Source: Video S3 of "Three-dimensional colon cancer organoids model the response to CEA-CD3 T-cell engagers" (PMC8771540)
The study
The authors grow human colon cancer spheroids (cell lines) and patient-derived organoids in 3D, add preactivated human T cells and bispecific antibodies binding CEA on tumor cells and CD3 on T cells, and follow them by live confocal microscopy.

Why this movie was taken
Tumors vary in surface CEA, so structures with low and high CEA were mixed in one culture with T cells and CEA-TCB (1 µg/ml on the first title card). First sequence: HT29 spheroids (CEA low, magenta/pink) with LS174T-mCherry spheroids (CEA high, red). Second sequence: patient organoids 47550 (CEA low, red) and 47389 (CEA high, purple). T cells are blue; green is a probe for active caspase 3 (apoptosis). The red and purple outlines drawn late in the film are not explained; they probably mark the two organoid types. Cultures sit in Matrigel/collagen. Stacks were generally taken every 3 min, but these videos ran longer, so the interval is uncertain. A clock in hours is printed and may restart between sequences; scale bar 100 µm in the last frame.

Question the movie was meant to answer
Where and when does caspase 3 signal appear in each type of tumor structure when both share a culture with T cells and CEA-TCB?

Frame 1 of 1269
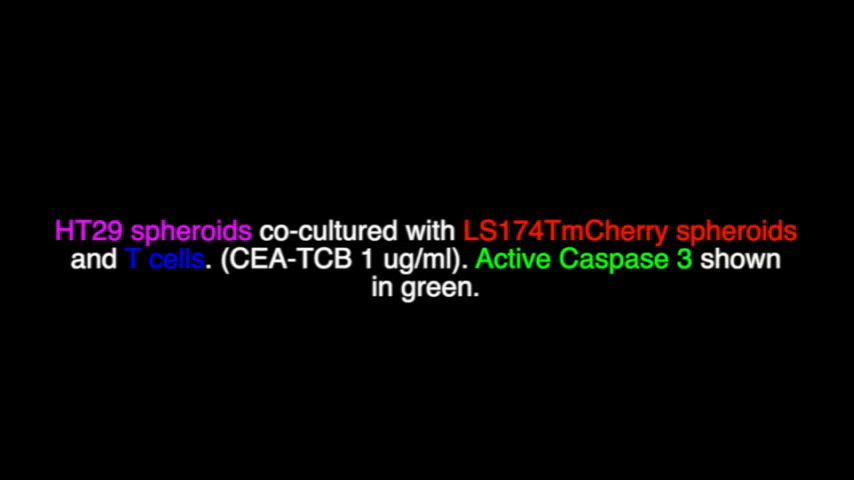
The system is a three-way culture in a gel of tumor-like matrix: HT29 spheroids carrying little surface CEA, LS174T-mCherry spheroids carrying much more, and preactivated human T cells that must crawl through the matrix to reach either one. CEA-TCB links the two sides, one end gripping CEA on the tumor cell and the other CD3 on the T cell, so that T cells can be triggered whatever antigen their own receptors recognise. In other work, such bridging builds a cytolytic synapse; the T cell releases perforin and granzymes, and granzyme B activates caspase 3 directly and through mitochondria. The caspase 3 probe therefore reports commitment to apoptosis, though it can also light up in dying T cells.

Because both spheroid types share the same T cells and drug, the experiment asks whether killing follows CEA density or spills over. CEA-low cells might be spared, killed later, or harmed as bystanders through cytokines such as IFN-γ and TNF, or through Fas ligand.

No cells are visible yet: this frame is the title card, which names the partners and the 1 µg/ml dose. The starting contacts and baseline caspase 3 activity thus remain unknown, and the first images must supply them.

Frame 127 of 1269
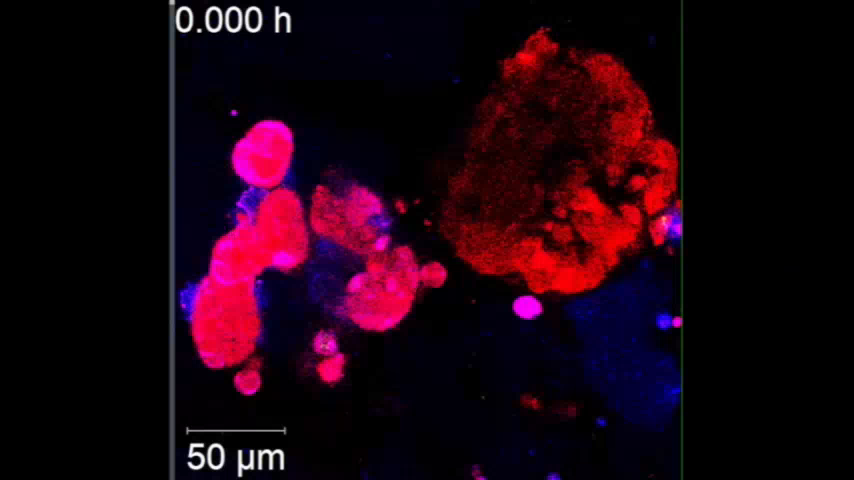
At the start of the recording, both tumor types are intact and almost free of active caspase 3, so most cells have not yet entered apoptosis. The exceptions are faint pale specks in a small cell or fragment beside the HT29 group and at the outer edge of the LS174T spheroid, too weak to call killing.

The HT29 cells form compact, smooth-edged lobes about 30–45 µm across, while the LS174T-mCherry cells have built one lobulated mass over 100 µm wide. Dark gaps between its cells may be lumens or mucus, since LS174T is known to secrete mucin. Its dimmer mCherry interior may simply reflect light loss or the depth of the section.

T cells already lie against several HT29 lobes, and a few sit at the LS174T margin; the broad, faint T-cell signal below that spheroid is probably out of focus. Contact with CEA-low cells therefore precedes any clear caspase response, and proximity alone does not show that CEA-TCB has triggered a synapse.

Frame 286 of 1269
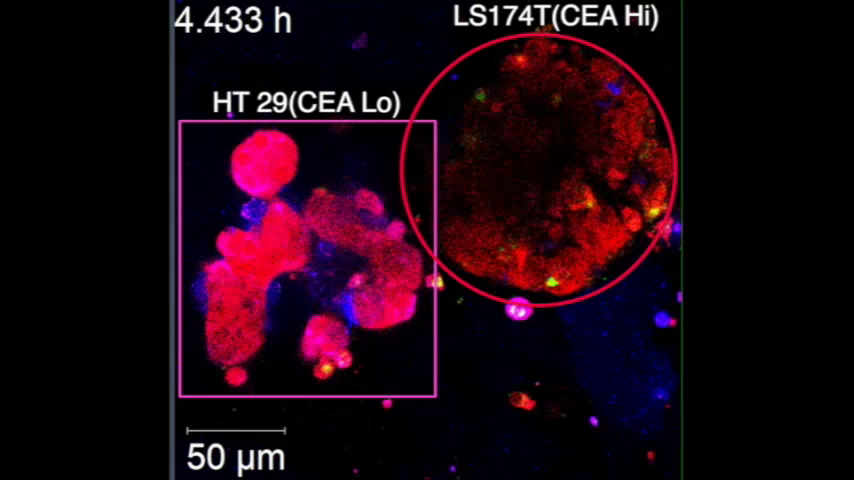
LS174T cells begin entering apoptosis while the HT29 lobes largely hold out, as expected if CEA density sets how readily CEA-TCB triggers T cells. Caspase 3 signal is clear at the LS174T outer margin by about 1.5 h. By 2.2 h it marks several separate spots near the edge and the internal clefts, and the brightest persist to 4.4 h as weaker ones appear elsewhere. This scattered pattern suggests cell-by-cell killing, perhaps by granzyme delivery. T cells now overlap the spheroid, but the frames do not resolve which contacts caused which deaths.

The HT29 lobes are not wholly spared: a small, weak caspase 3 patch appears at the edge of one lobe by about 2.5 h and is still there at 4.4 h, without spreading. T cells stay against the lobes, including a brighter one by 4.4 h. Neighbouring lobes merge into a smoother mass, which suggests that adhesion remains intact. Small cells or fragments outside the lobes do turn caspase-positive, including one between the two tumor types; their identity is uncertain, so bystander killing remains unproven.

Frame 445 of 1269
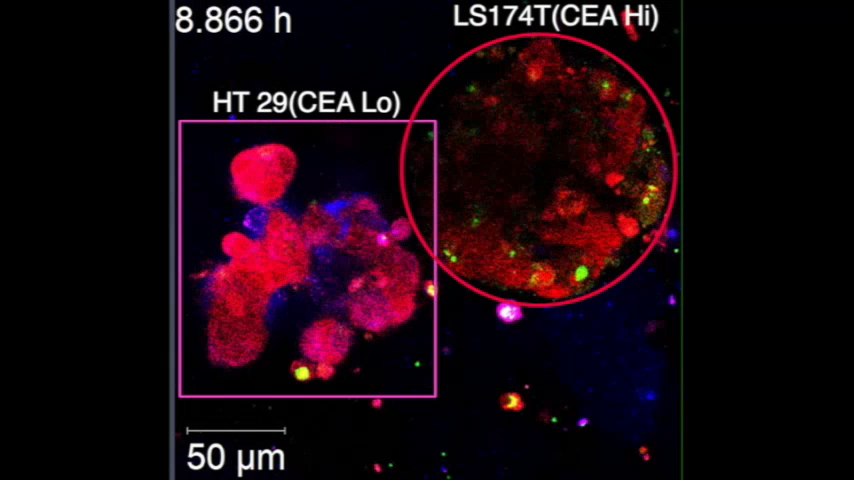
LS174T killing is now spreading from isolated cells to small neighbourhoods. Until about 6.6 h caspase 3 stays mostly in scattered spots; by 7.4 h a patch of cells at the outer margin, away from HT29, becomes speckled with it and remains so, while new spots appear near the lower edge and one there grows into a bright, rounded body by 8.9 h. The grainy patch probably contains several dying cells or apoptotic fragments, perhaps because activated T cells have gathered or killed serially there, but T cells are hard to see in it.

T cells keep touching HT29 lobes: bright T-cell signal appears at a different lobe surface at 4.4, 5.2, 5.9 and 8.9 h, while one T cell stays wedged between two lobes. Brief contacts would fit too little CEA to give a stop signal, although one T cell cannot be tracked between images. Apoptosis nevertheless starts at isolated HT29 sites: a spot on the outer flank of the left lobe from about 6.3 h, another at the edge of the right-hand mass, clear by 7 h, and a faint one at the far edge of the uppermost lobe from 8.7 h. A small cell attached to the lowest lobe becomes strongly positive by 7.4 h; whether it is HT29 is uncertain. Most HT29 tissue remains negative.

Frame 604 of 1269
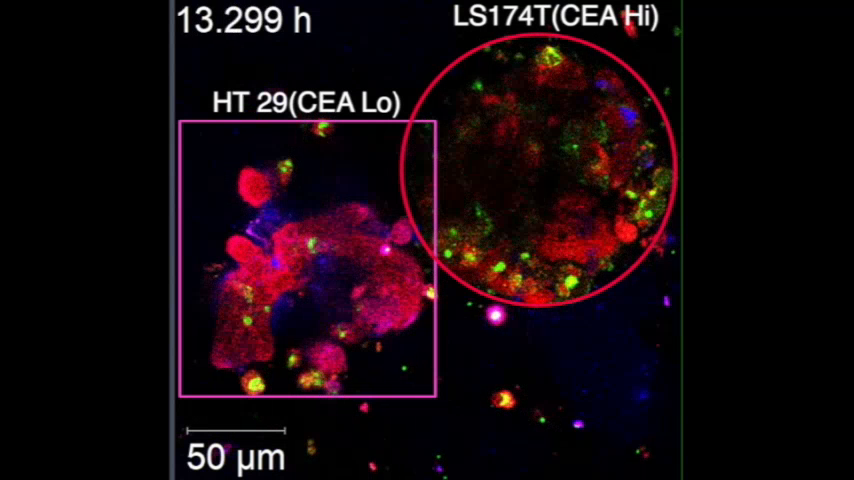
HT29 apoptosis now grows from isolated spots into the loss of whole cells, so low CEA has delayed rather than prevented death here. In the uppermost lobe, the faint caspase 3 spot sharpens by 9.6 h and spreads through one flank by 11.1 h. That flank bulges out and then shrinks to a detached remnant by 13.3 h, leaving a smaller, caspase-negative lobe. The survivors probably stay adherent while dying cells are shed, as epithelia often do. Other positive bodies appear inside the left lobe and beneath it by 11.6 h.

The trigger is unclear. No T cell is visible where the uppermost lobe's spot lies, and the wedged T cell sits at its opposite end. A T cell does touch the base of the left lobe at 11.4 h, just before a positive body becomes obvious there, but a faint spot preceded it. An out-of-plane hit, cytokines from T cells activated on LS174T, or spontaneous death could each explain these deaths.

LS174T killing broadens meanwhile. Caspase-positive bodies multiply along the lower margin from about 11 h. A new one lights up at the upper edge from about 12 h, near where a T cell sat at 11.1 h, which suggests but does not prove a direct hit.

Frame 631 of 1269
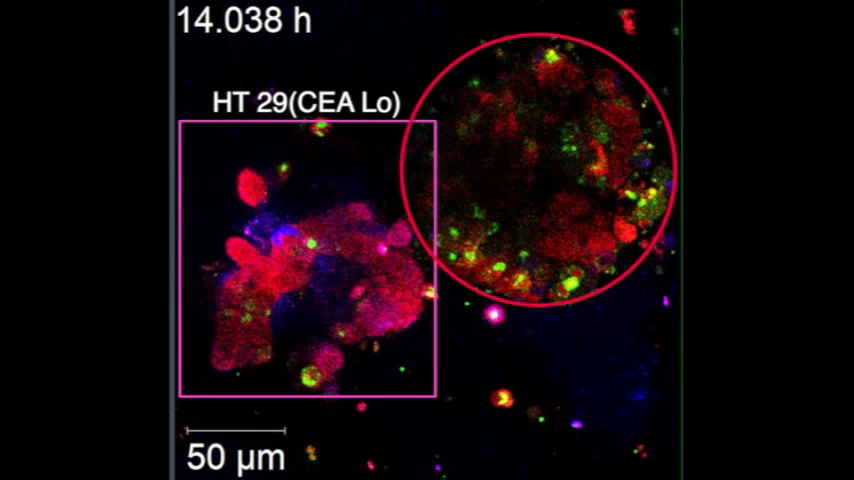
T cells are patrolling the HT29 lobes rather than settling on them, which supports the idea that low CEA gives a weak stop signal. A bright T-cell signal lies in the notch between lobes at 13.3 h, stretches as a crescent along the small left lobe at 13.5–13.6 h, rounds its outer face at 13.7 h, then leaves the plane at 13.9 h before T-cell signal appears on the main mass by 14.0 h. If this is one cell, the last move is about 20 µm in some 8 min, plausible for crawling, but the gap breaks the track. The touched lobes show no new caspase 3; the spot beside its final position was already there. Caspase activation can lag a hit, however, so this does not exclude a delayed effect.

A T cell also visits the caspase-positive lower margin of LS174T from about 13.5 h, moves inward by 13.7 h, then leaves the plane. Thus visible contacts can be short even on CEA-high cells, although deaths remain far more numerous there.

Of two dying bodies below HT29, one vanishes, returns and vanishes again within about 20 min, so it is bobbing through the focal plane rather than disintegrating; the other becomes compact and rounded. The surviving HT29 mass keeps its shape.

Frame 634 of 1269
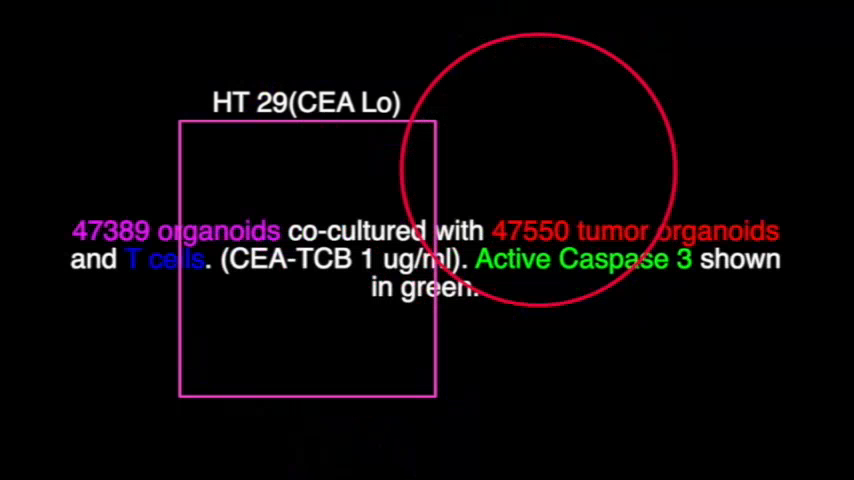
The HT29–LS174T recording ends with killing incomplete. At 14.0 h LS174T carries many caspase 3-positive bodies, mostly along its margin, while much of its interior remains negative; HT29 keeps most of its mass with only scattered positive spots. Higher CEA thus goes with earlier, more widespread death here, but one pair of lines cannot separate CEA from other differences, such as sensitivity to granzyme or mucus barriers.

The system now changes to patient organoids, 47389 (CEA high) and 47550 (CEA low), with T cells and the same 1 µg/ml CEA-TCB. No cells are visible yet, and the HT29 label and outlines are leftovers. The tumor colour code is roughly reversed relative to CEA level, so if killing again favours the CEA-high structures, a labelling artefact becomes less likely. In other work, CEA varies from cell to cell within patient organoids, so patchy killing inside one organoid is probably to be expected.

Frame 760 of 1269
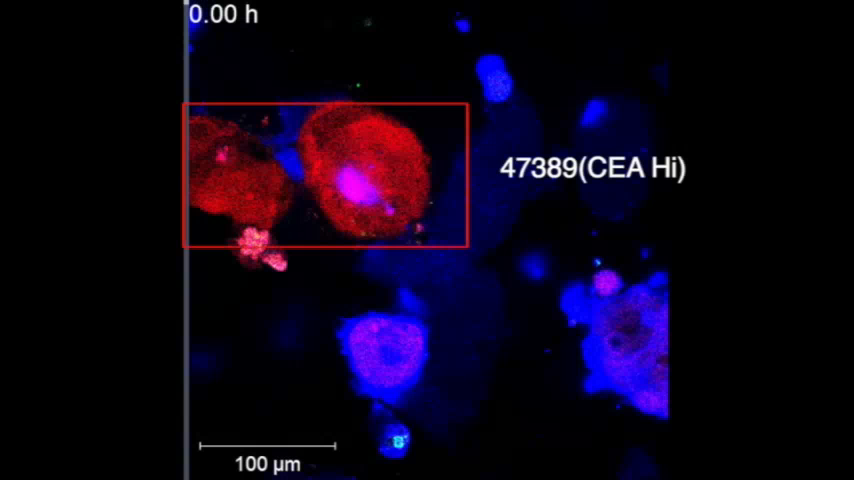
At the start of the organoid recording, T cells already appear gathered on the CEA-high organoids, before those organoids show clear caspase 3 activity. T-cell signal without tumor dye rims the roughly 60 µm 47389 organoid and forms lumpy bulges on its larger neighbour. This fits CEA-TCB holding T cells where CEA is dense, although time since mixing is unknown and chance seeding is possible. The T-cell channel is also bright right through the organoid cores, where the 47389 display itself overlaps it, so only the dye-free rim can be read as T cells; the broad, faint shapes nearby may be out-of-focus organoids.

The two 47550 organoids, one nearly 100 µm across, have smooth, largely bare surfaces, with T-cell signal mainly in the gap between them. The bright patch inside the larger one is ambiguous: an infiltrated or overlying T cell, or shed material in a lumen.

Baseline apoptosis is low but not absent. One strong caspase-positive spot lies in a small, T-cell-labelled body below the smaller 47389 organoid, perhaps a dying T cell. A cluster of cells attached beneath the smaller 47550 organoid is already weakly positive, so some CEA-low cells may have been dying before the recording began.

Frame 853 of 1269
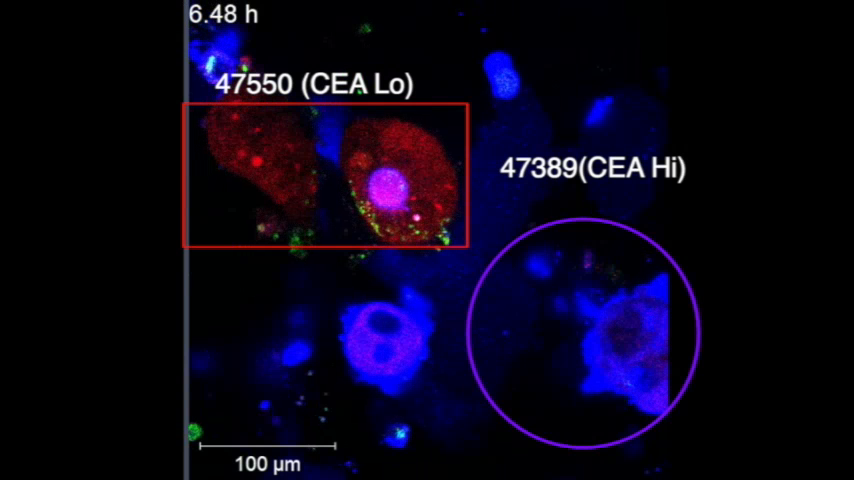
Caspase 3 activity rises first around the CEA-low organoids here, the reverse of the order seen with LS174T and HT29. The cell cluster below the smaller 47550 organoid, already weakly positive, breaks down by 1–2 h and leaves positive debris beside it. Fine specks then line the lower edge of the larger one, a few from about 1 h and many more between 5.3 and 6.5 h. These are probably apoptotic fragments or a few dying surface cells, since most of that organoid stays negative and smooth. A slender T-cell-like body lies over the smaller 47550 organoid at 1.0–3.3 h, but no T cell is visible where the specks form, so their cause is open. A T-cell-labelled body above the smaller organoid also turns strongly positive by 5.6 h and may be a dying T cell.

The 47389 organoids keep their T-cell-labelled rims, yet their bodies remain almost caspase-negative. A rounded cell beside the larger one shrinks and breaks up, with a positive spot nearby at 3.3–4.3 h and another, intermittent one in its lower part. The smaller one's cavities enlarge, perhaps by lumen swelling.

The body inside the larger 47550 organoid rounds to about 30 µm, too big for one T cell; luminal contents or a cell cluster now seem likelier.

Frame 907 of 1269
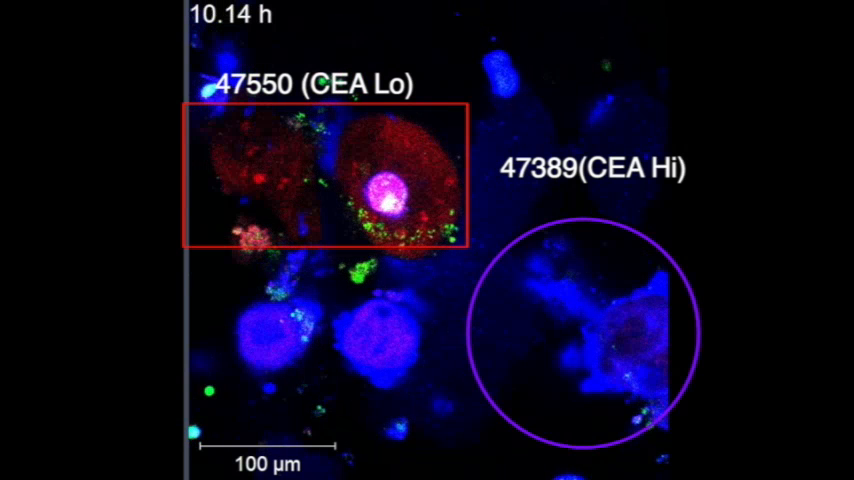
The CEA-high side is now beginning to show caspase 3, but at its T-cell-covered borders rather than through its tissue. A third T-cell-labelled, 47389-like organoid, about 55 µm wide, appears blurred at 7.3 h, fades at 7.7 h and returns sharper by 9.0 h, so it is moving through the focal plane. Its caspase-positive spots, in the edge facing its neighbour, overlap T-cell signal, so they could be dying T cells or tumor cells under attack. Similar spots appear at the lower edge of the larger 47389 organoid from 9.0 h, as T-cell signal forms a bridge outward from its upper side.

The smaller 47389 organoid loses its large cavity between 9.3 and 9.6 h without caspase 3 in its wall. The lumen may have leaked and collapsed, but with a neighbour shifting in depth, a changed section is at least as likely.

CEA-low death keeps growing meanwhile: caspase-positive area in and just below the larger 47550 organoid rises roughly fourfold from 6.2 to 10.4 h. Specks multiply along its lower edge, a caspase-positive clump about 20 µm long forms beneath it from 6.8 h, probably shed material, and its inner body brightens from about 7 h, consistent with apoptosis of luminal contents. A granular cluster carrying 47550 dye grows under the smaller organoid, probably disintegrating cells.

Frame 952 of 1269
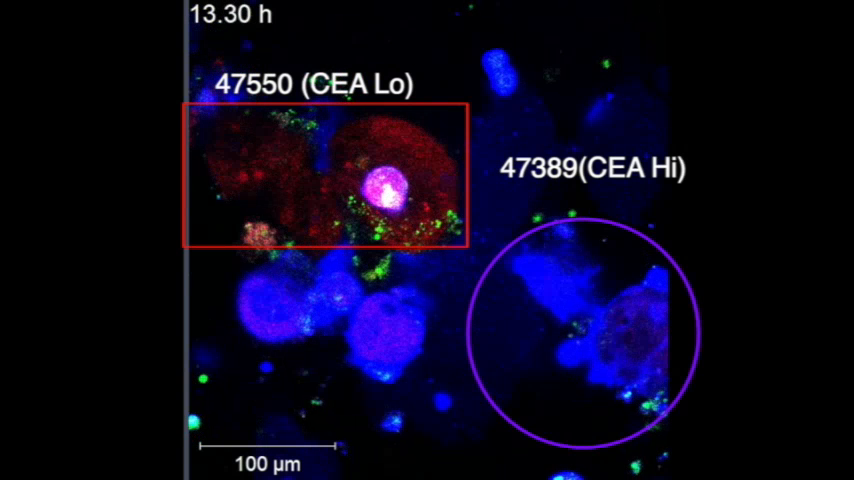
Caspase 3 activity is slowly extending along the borders of the CEA-high organoids, where T-cell signal is building up. The T-cell-labelled bridge on the larger 47389 organoid keeps its length of roughly 80 µm but widens from about 25 to 50 µm. Three hours is short for division to explain this, so either more T cells have been recruited or a T-cell-coated organoid is rising into focus, as the third organoid just did; the bridge shows no tumor tint yet. The caspase-positive spots at that organoid's lower edge become brighter, and a few appear beside the bridge by 13.3 h.

Between the two smaller 47389-like organoids, a diffuse T-cell-labelled area resolves into a rounded body about 35 µm wide by 12.3 h, with caspase-positive specks by 12.8 h. It is too large for one T cell and carries some tumor-dye tint, so it may be a small organoid or a mixed cluster. Specks also form in the lower bulge of the middle organoid. The spots overlap T-cell signal, leaving the dying cells' identity open.

The larger 47550 organoid keeps its caspase-positive lower edge while most of its body stays negative, so no broad wave of apoptosis has reached it.

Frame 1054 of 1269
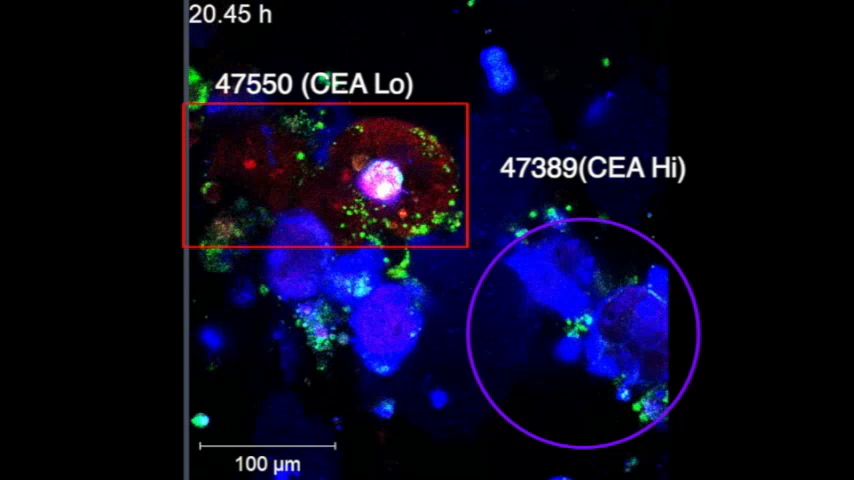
Apoptosis is now advancing in both organoid types, still as specks and clusters rather than a wave through whole organoids. In the larger 47550 organoid, caspase 3 spots that were confined to the lower edge appear along the opposite, outer edge by 16.8–18.1 h and persist, so low CEA has not spared it. Few T cells are visible there, so out-of-plane contacts, soluble factors such as IFN-γ or TNF, and spontaneous death all remain possible. The granular 47550-labelled cluster loses dye as caspase-positive debris collects around it, consistent with disintegration.

Among the 47389-like organoids, the small middle body turns clearly caspase-positive from 14.6 h. Debris then appears below it and condenses by 16.8 h into a persistent mass about 40 µm long with mixed T-cell and tumor signal, probably dying cells of both kinds. The smallest organoid deforms and shifts toward 47550, perhaps pulled by T cells or a moving gel. Around the larger one, spots intensify at the bridge junction and tip, while most of its body stays negative.

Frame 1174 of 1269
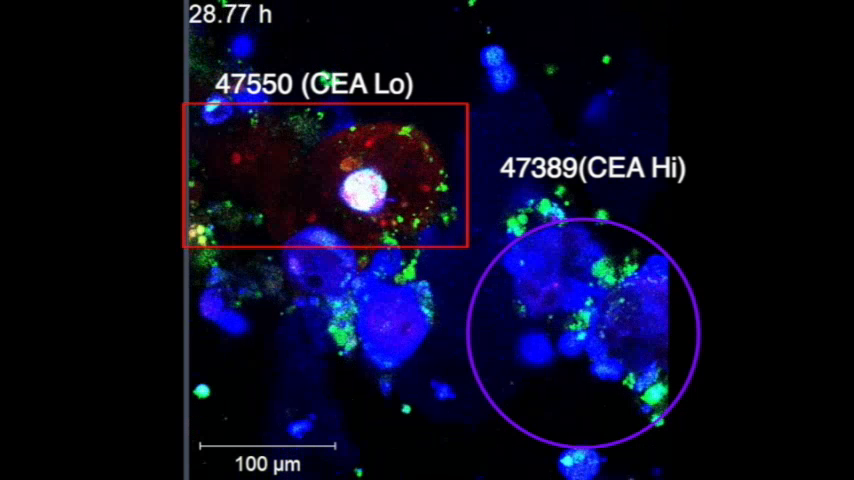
Caspase 3 activity is shifting toward the CEA-high side. Around the circled 47389 organoids, clusters at the bridge tip, at its junction and along the lower border enlarge and brighten, with a first step by about 22 h and another near 25–26 h; caspase-positive area there more than doubles between 20.8 and 28 h and overtakes that at the larger 47550 organoid at about 24 h. Debris between the smaller 47389-like organoids also grows brighter, and specks spread along the middle one's flank by 28.8 h. This fits continuing attack from the margins, though dying T cells may contribute. The smallest organoid develops cavities yet stays largely caspase-negative, so these cannot be read as apoptosis.

The bridge becomes rounded with tumor-dye tint inside by 27–29 h, so it is probably at least partly a 47389 organoid.

In the larger 47550 organoid, specks peak near 22 h and then thin out, especially along the lower edge, while its outline survives. Fragments were probably shed or lost signal, though drift in focus could contribute. Its inner body gains caspase signal abruptly at about 26.1–26.6 h while its already near-saturated dyes do not change, consistent with dying luminal material. Near the smallest 47389-like organoid, a 47550-labelled fragment appears strongly caspase-positive at 25.9 h, then shrinks and disappears.

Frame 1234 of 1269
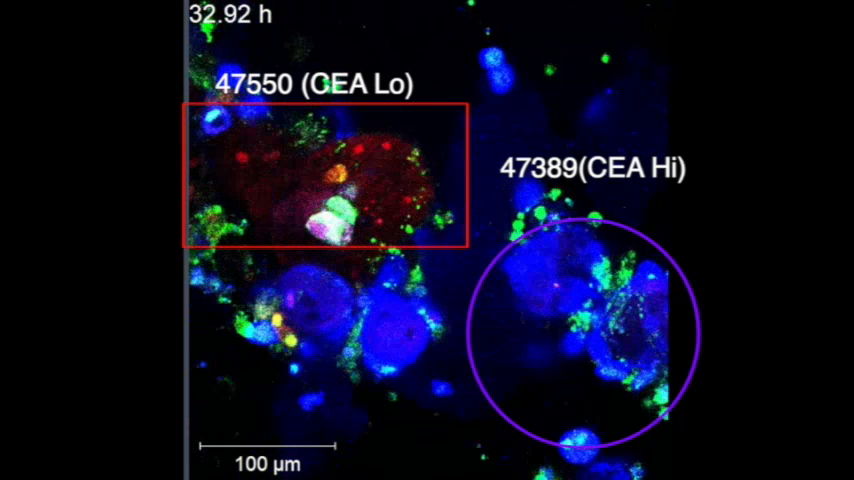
Dying cells are now moving from caspase activation to breakdown, while attack on the larger 47389 organoid reaches inward. Caspase-positive specks, previously mostly along its border, spread over the visible body, covering about 7% of a central patch at 29.7 h and 20% by 32.8 h. The attached former bridge becomes smoother and stays mostly negative, with rounded, probably apoptotic bodies at its tip. This strengthens the view that it is largely an organoid.

Inside the larger 47550 organoid, the inner body divides into two parts from about 31.3 h. One keeps mainly caspase signal while the other retains mixed dyes, and a faint haze then appears around them. Leakage from dying luminal cells would explain this, while the surrounding organoid survives. Around the smaller 47550 organoid, caspase-positive debris at its lower flank grows into a bright clump by about 31 h.

An isolated caspase-positive cell, probably a T cell, loses T-cell dye by 30.3 h, swells slightly and fades to a ring that is barely visible by 32.9 h, as in secondary necrosis, although a move out of focus could contribute. Beside the smallest 47389-like organoid, a T-cell-labelled body too large for one T cell becomes caspase-positive next to 47550-labelled debris. Debris on the middle organoid's flank thins, so caspase signal records recent deaths, not their cumulative total.

